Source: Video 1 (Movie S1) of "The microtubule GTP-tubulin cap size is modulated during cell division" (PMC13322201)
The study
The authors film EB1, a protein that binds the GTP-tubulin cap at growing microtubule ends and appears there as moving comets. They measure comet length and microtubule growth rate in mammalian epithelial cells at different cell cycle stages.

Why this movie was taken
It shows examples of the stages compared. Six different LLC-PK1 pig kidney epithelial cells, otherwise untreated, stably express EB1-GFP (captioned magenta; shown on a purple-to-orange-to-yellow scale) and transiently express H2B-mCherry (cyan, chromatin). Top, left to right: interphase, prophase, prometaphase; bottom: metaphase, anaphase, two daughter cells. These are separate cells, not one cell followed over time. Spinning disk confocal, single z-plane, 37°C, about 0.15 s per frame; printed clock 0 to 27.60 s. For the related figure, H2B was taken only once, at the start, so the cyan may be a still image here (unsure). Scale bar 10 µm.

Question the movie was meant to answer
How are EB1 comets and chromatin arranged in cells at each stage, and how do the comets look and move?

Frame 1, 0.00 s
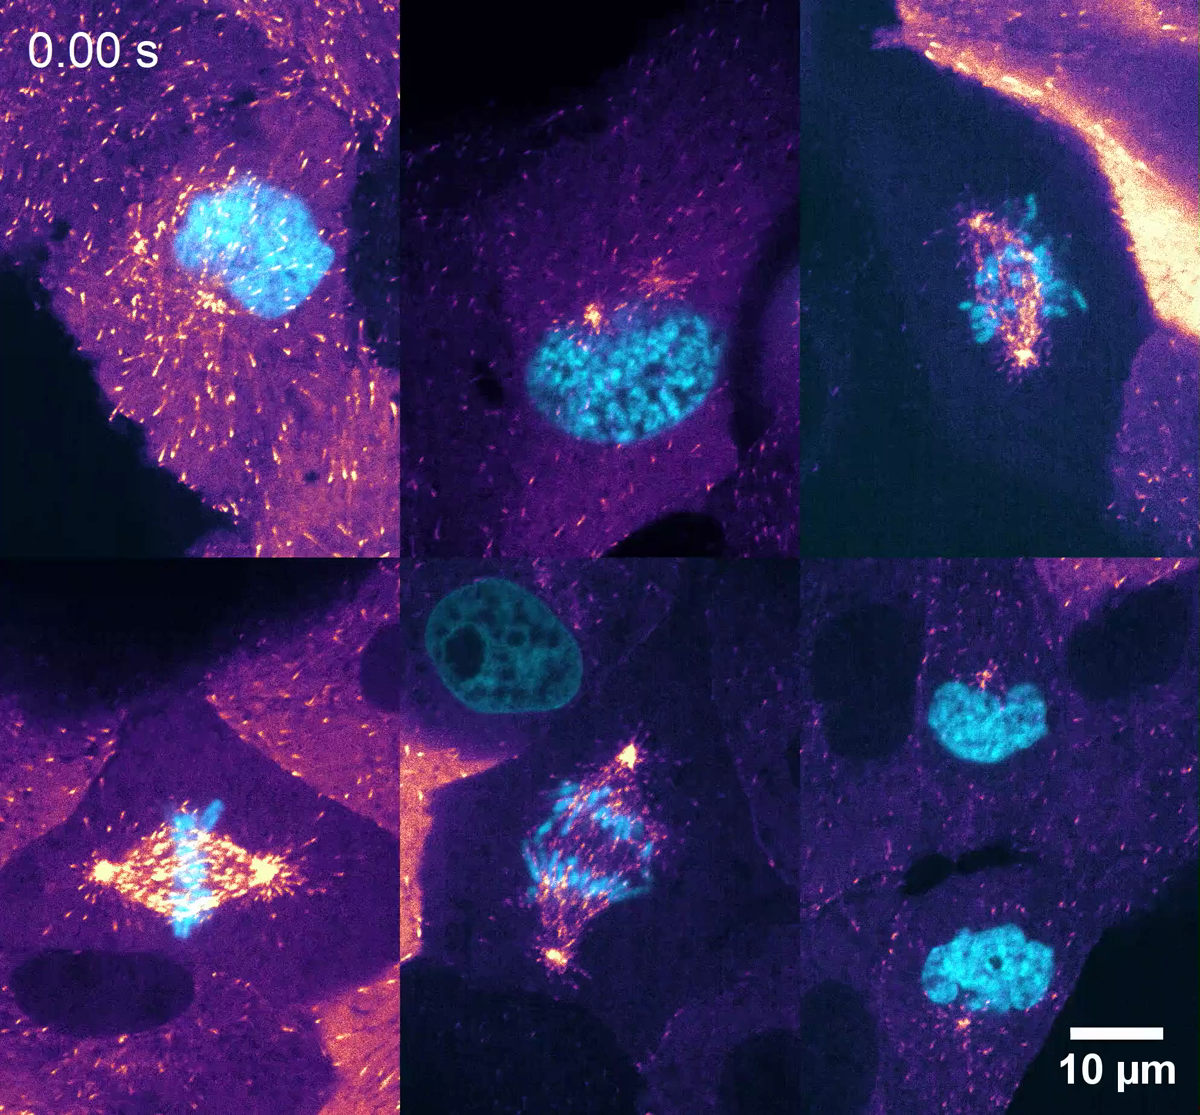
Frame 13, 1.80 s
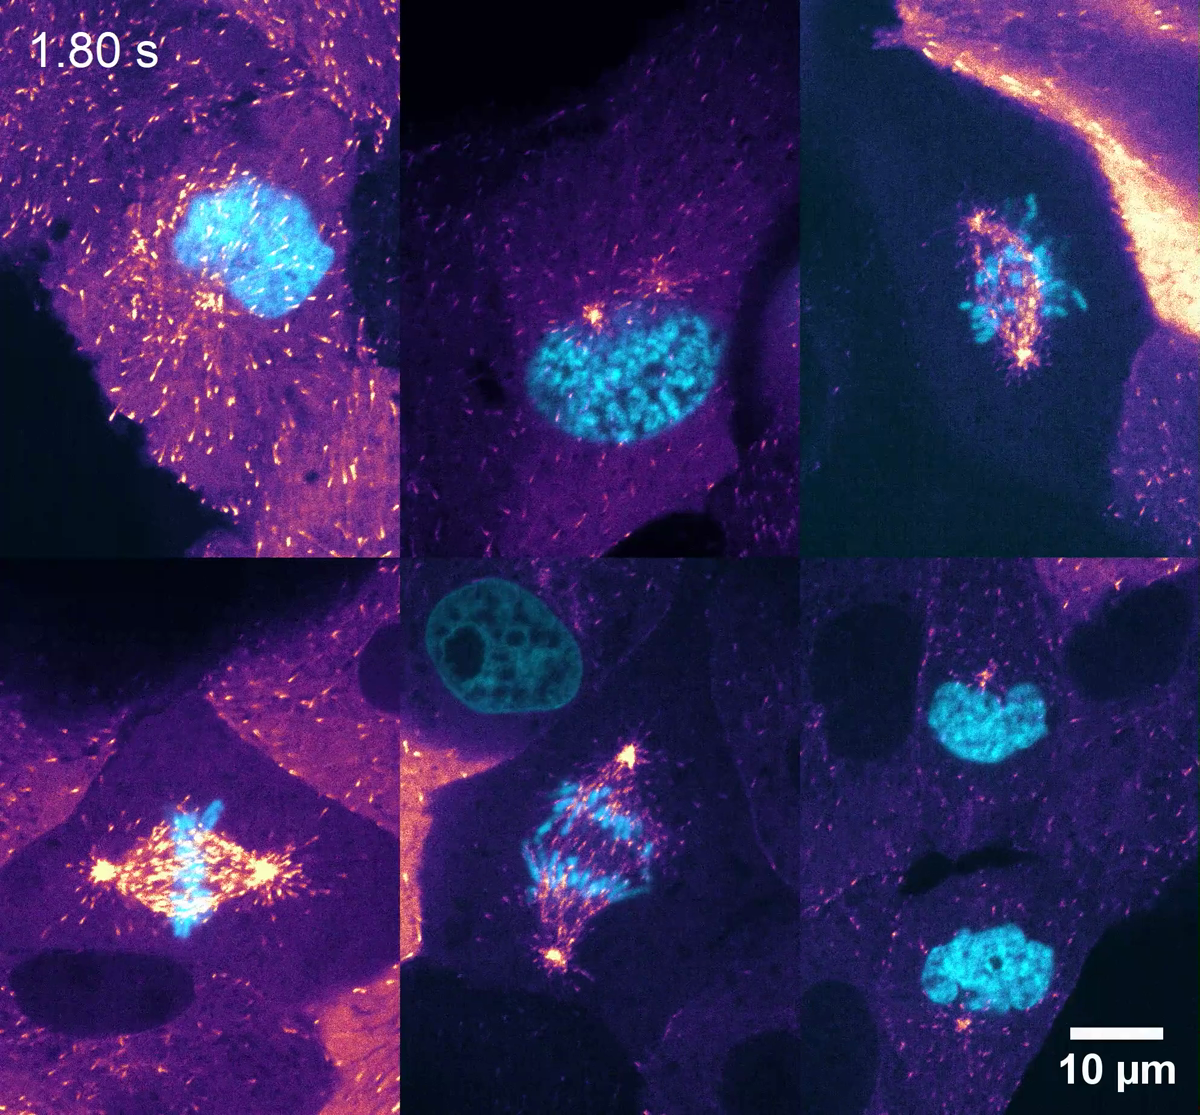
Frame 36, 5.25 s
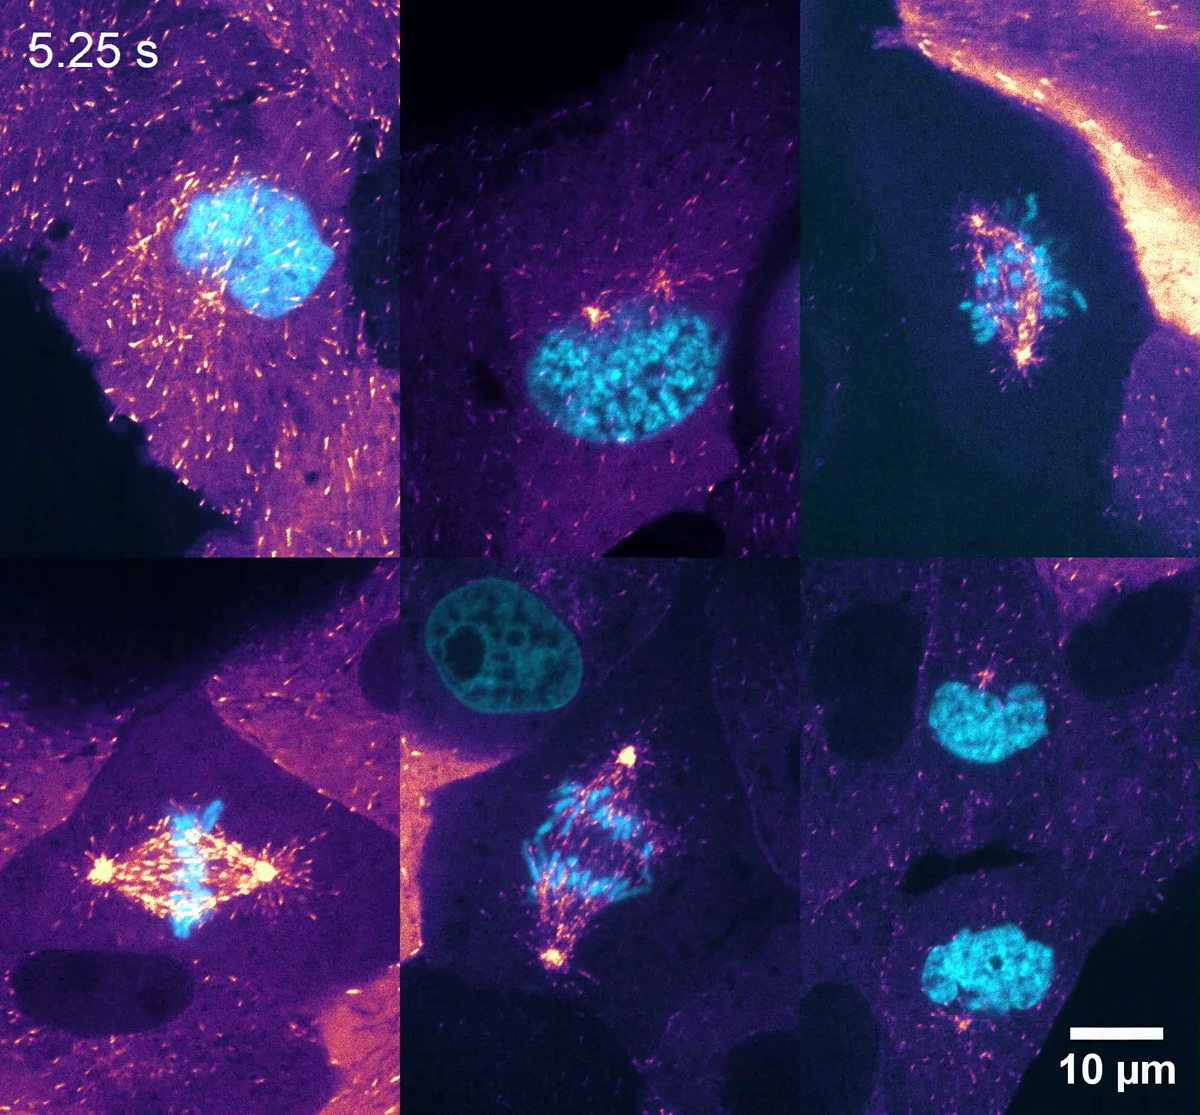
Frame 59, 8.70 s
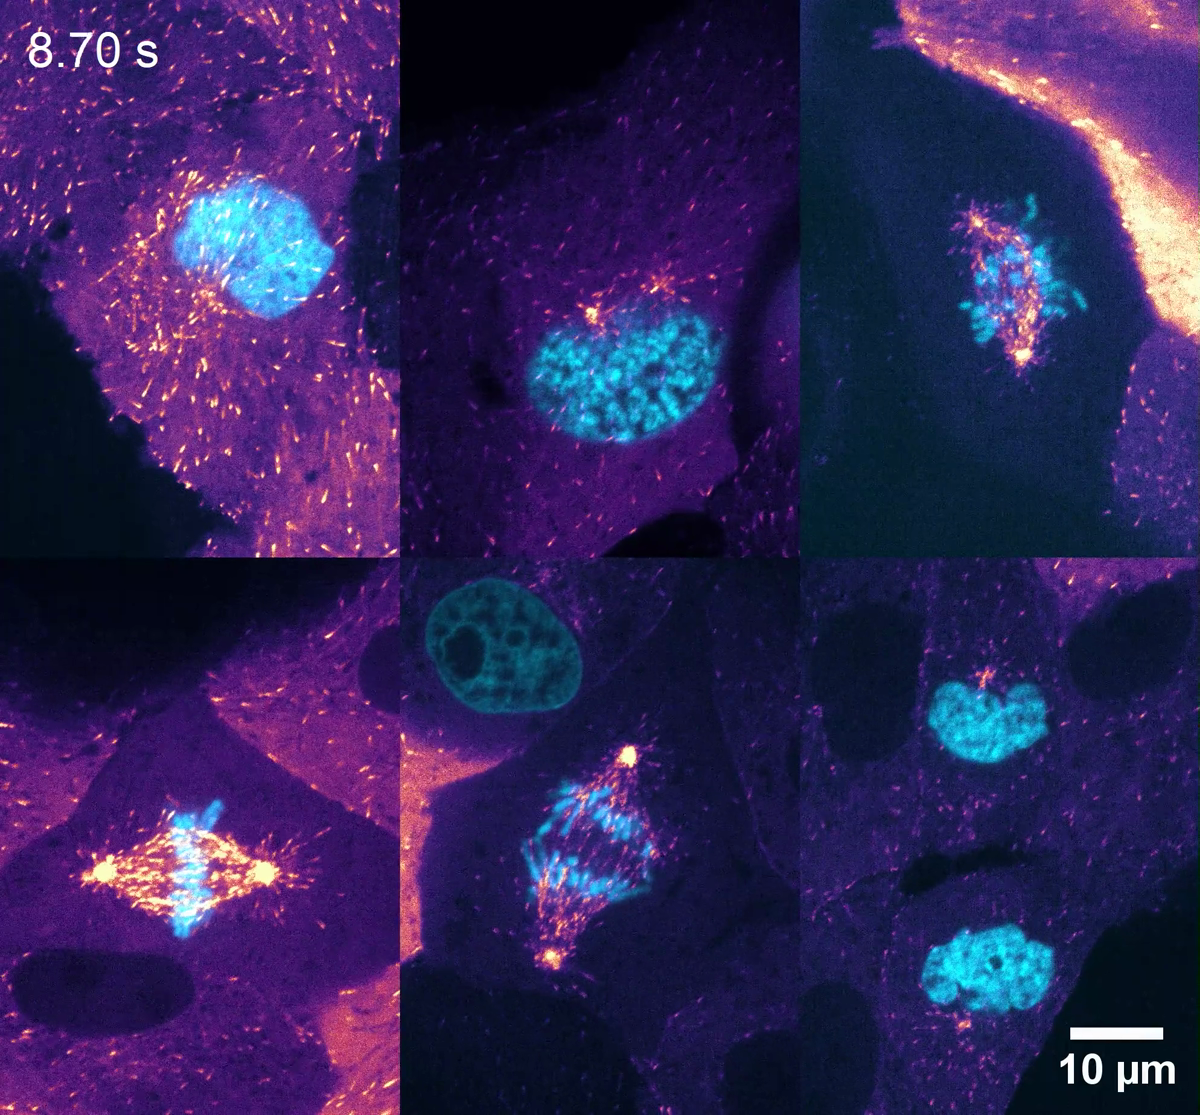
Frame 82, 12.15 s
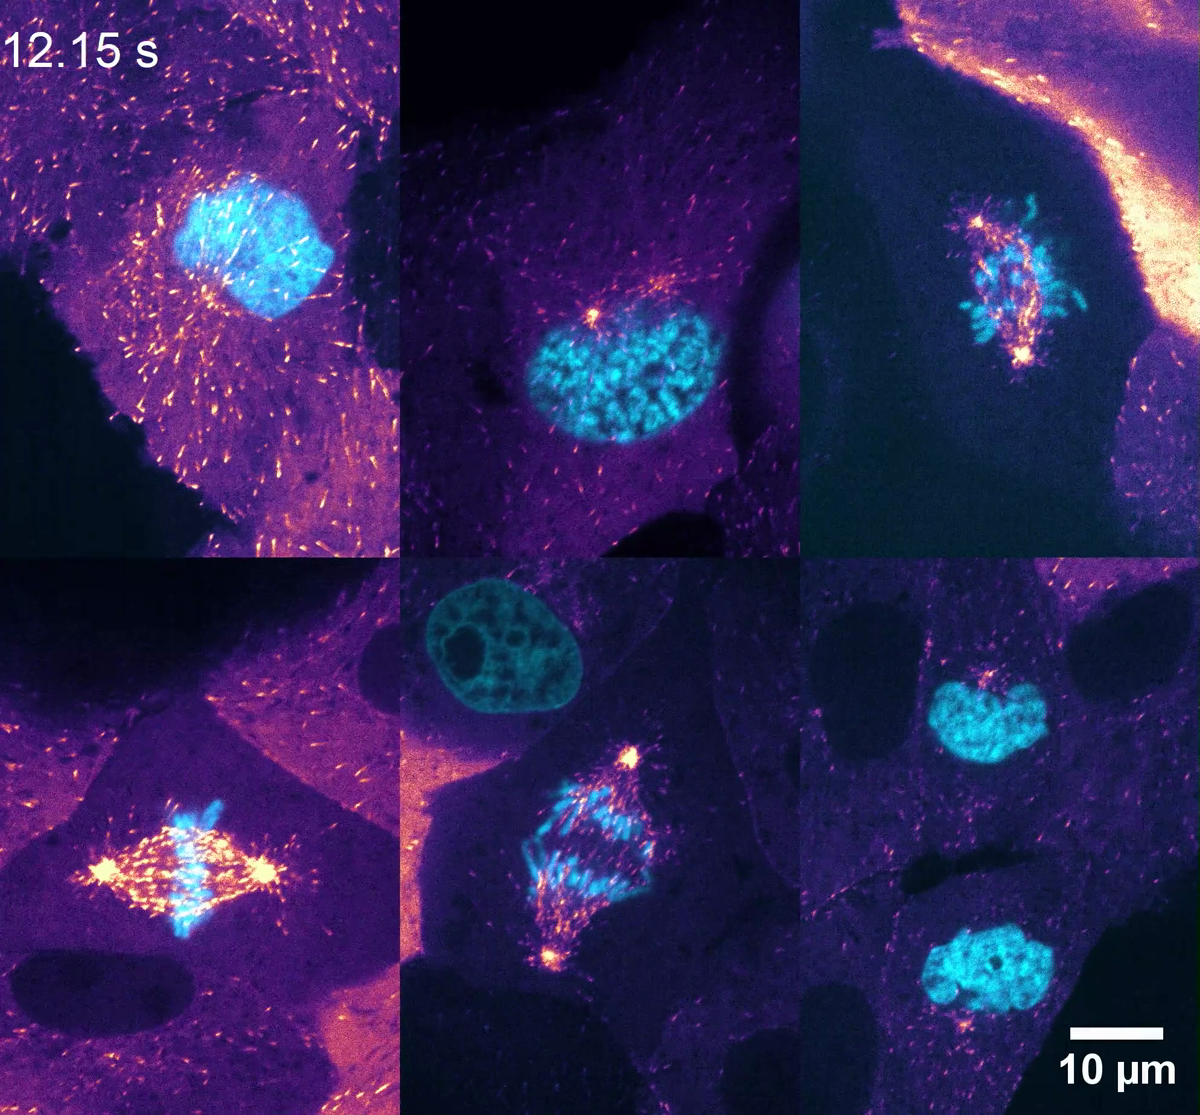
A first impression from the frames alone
Growth speed varies about twofold between cells while comet length barely changes. Frames (earlier measurements): growth is about 0.22 µm/s in the metaphase asters, 0.16-0.17 in prometaphase, anaphase and interphase, 0.13 in prophase cytoplasm and 0.11-0.12 in the daughters, yet comets are about 0.6-0.7 µm long in most cells. Established: with a fixed lifetime of EB1 binding sites, comet length should scale with growth speed. Inference: by simple division, the sites would last roughly 3 s behind metaphase ends and over 5 s behind daughter ends. That would mean cap maturation is faster in metaphase, or slower after exit, so stages could differ in cap turnover even when comet length looks the same. The optical limit sets a floor on length and compresses differences. There is one cell per stage, and EB1-GFP level varies and may itself affect speed and maturation.

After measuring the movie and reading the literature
Length-over-speed misjudges how long comet tails last
In this movie microtubule ends grow faster around one metaphase spindle than in one pair of daughter cells, but so do those in the neighbouring non-dividing cells, and the suggestion that end caps last longer in the daughters comes from dividing a blurred comet length by speed, which gives the same false difference inside a single cell.

Tests this claim needs but that cannot be run here: raw data, a measured blur, several cells per stage and CDK1 inhibition. The movie has one cell per stage and two daughters of one division.

Growing microtubule ends carry EB1 over lattice that has not yet matured; if maturation takes a fixed time, faster ends have longer comets. The first reader saw about twofold speed differences with nearly equal lengths and proposed sites lasting about 3 s in metaphase and over 5 s in daughters.

The speed difference is seen but smaller. Tracked comets averaged 0.21 µm/s in metaphase asters (36 comets) and 0.13 in daughters (67), 1.65-fold, or 1.46-fold in medians. Kymographs show mostly straight, steady tracks. But metaphase asters do not differ from the non-mitotic neighbours in their own panel (p=0.54), while the neighbours in the two panels differ strongly (p=1.4e-7). In this movie stage cannot be separated from field.

The near-constant length is seen only in raw widths, 0.5-0.67 µm. In simulation a doubled tail changes the width only from 0.51 to 0.65 µm. Fitted tails were 0.38 µm in metaphase and 0.22 in daughters; the paper's type of fit gave 0.40 and 0.25.

The lifetime argument fails. Raw width over speed was higher for slow than for fast comets in 6 of 6 groups tested, including 5.1 against 2.8 s within the single interphase cell: the claimed stage difference, with no change of stage. After correction metaphase and daughters gave 1.80 and 1.77 s. At matched speed the daughters had shorter tails (0.225 against 0.347 µm), the opposite of the proposal.

Against my own reading: the corrected ratio still falls with speed inside cells, so blur at the assumed size is not the whole floor, and the comparison shifts with that size (2.13 and 2.25 s at 0.12 µm; 1.60 and 1.23 s at 0.20). I therefore do not claim that lifetimes are equal. Nor does the movie reproduce the paper's order: daughters are shortest, prometaphase is not short.

The source paper asks this question with 9 cells per stage at matched speeds. Length rises with speed in all stages, the slope differs by stage, prometaphase and anaphase are shortest, and daughters recover. It uses a plain exponential and a shared intercept. EB1-GFP level does not explain speed. The authors already suggest altered hydrolysis or phosphate release. An EB3 study found about 2 s decoration (PMC8606533). The mechanism is untested here; the general idea is the paper's headline, and the specific metaphase-daughter claim is unsupported.

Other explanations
Rival 1: faster maturation in metaphase or slower after exit, at the size proposed (about 3%). For: raw ratio 3.0 and 4.1 s; nominally at sigma 0.12 (2.13 and 2.25 s, difference -0.54 to 0.23). Against: no corrected difference at sigma 0.12-0.18; at 0.20 and at matched speed the daughters are shorter; the same false difference within single cells; the paper's Fig. 2G-H (9 cells per stage) puts daughters only slightly longer than metaphase at matched speed.

Rival 2: a modest stage effect at matched speed, as the paper reports (about 80% in general, resting on the paper's data). For, here: anaphase tail 0.262 [0.22-0.30] against interphase 0.304 [0.27-0.34] µm, overlapping intervals; FWHM at v=0.16 separates them (0.53 and 0.64). Against, here: prometaphase is not short (0.332, 11 comets), metaphase is not shorter than interphase (0.347), and daughters are the shortest (0.225). The movie does not reproduce the paper's order.

Rival 3: field, dish or focal plane sets the speed gap (about 60% as the larger part in this movie). For: neighbours differ alike (p=1.4e-7) and metaphase equals its neighbours (p=0.54). Against: the paper notes that growth rates change with stage and shows overlapping distributions. No test separates dish from focus.

Rival 4: EB1-GFP level (under 10%). For: panels differ in brightness. Against: Fig. S1, no correlation with speed (p=0.99, 56 cells); effect on decay length untested here.

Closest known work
PMC13322201 (source; opened): same cells, same length-against-speed measurement and same hypothesis of stage-dependent cap turnover; differs in using matched speeds and 9 cells per stage, with the reduction mainly in prometaphase and anaphase. PMC8606533 (opened at passages): EB3 in cultured cells, decoration time about 2 s, comet length correlated with preceding growth velocity; close to the pooled ratios here (1.5-2.6 s at sigma 0.16), but the passages read do not compare stages. PMC7018511 (abstract only): slower hydrolysis lengthens caps, mutant tubulin. Left as new: nothing established; only the caution that raw length/speed produces false lifetimes in this movie.

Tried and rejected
FWHM as a lifetime measure: rejected (simulation; within-cell thirds). Equal site lifetime in metaphase and daughters, my first reading: withdrawn, because the corrected ratio varies with speed and with assumed sigma, and daughters are shorter at matched speed. 'Blur is the whole cause': withdrawn for the same reason. Single-comet free-sigma fits: noisy. Saturated spindle comets: not analysed. Stage as the cause of the speed gap: not separable from field.

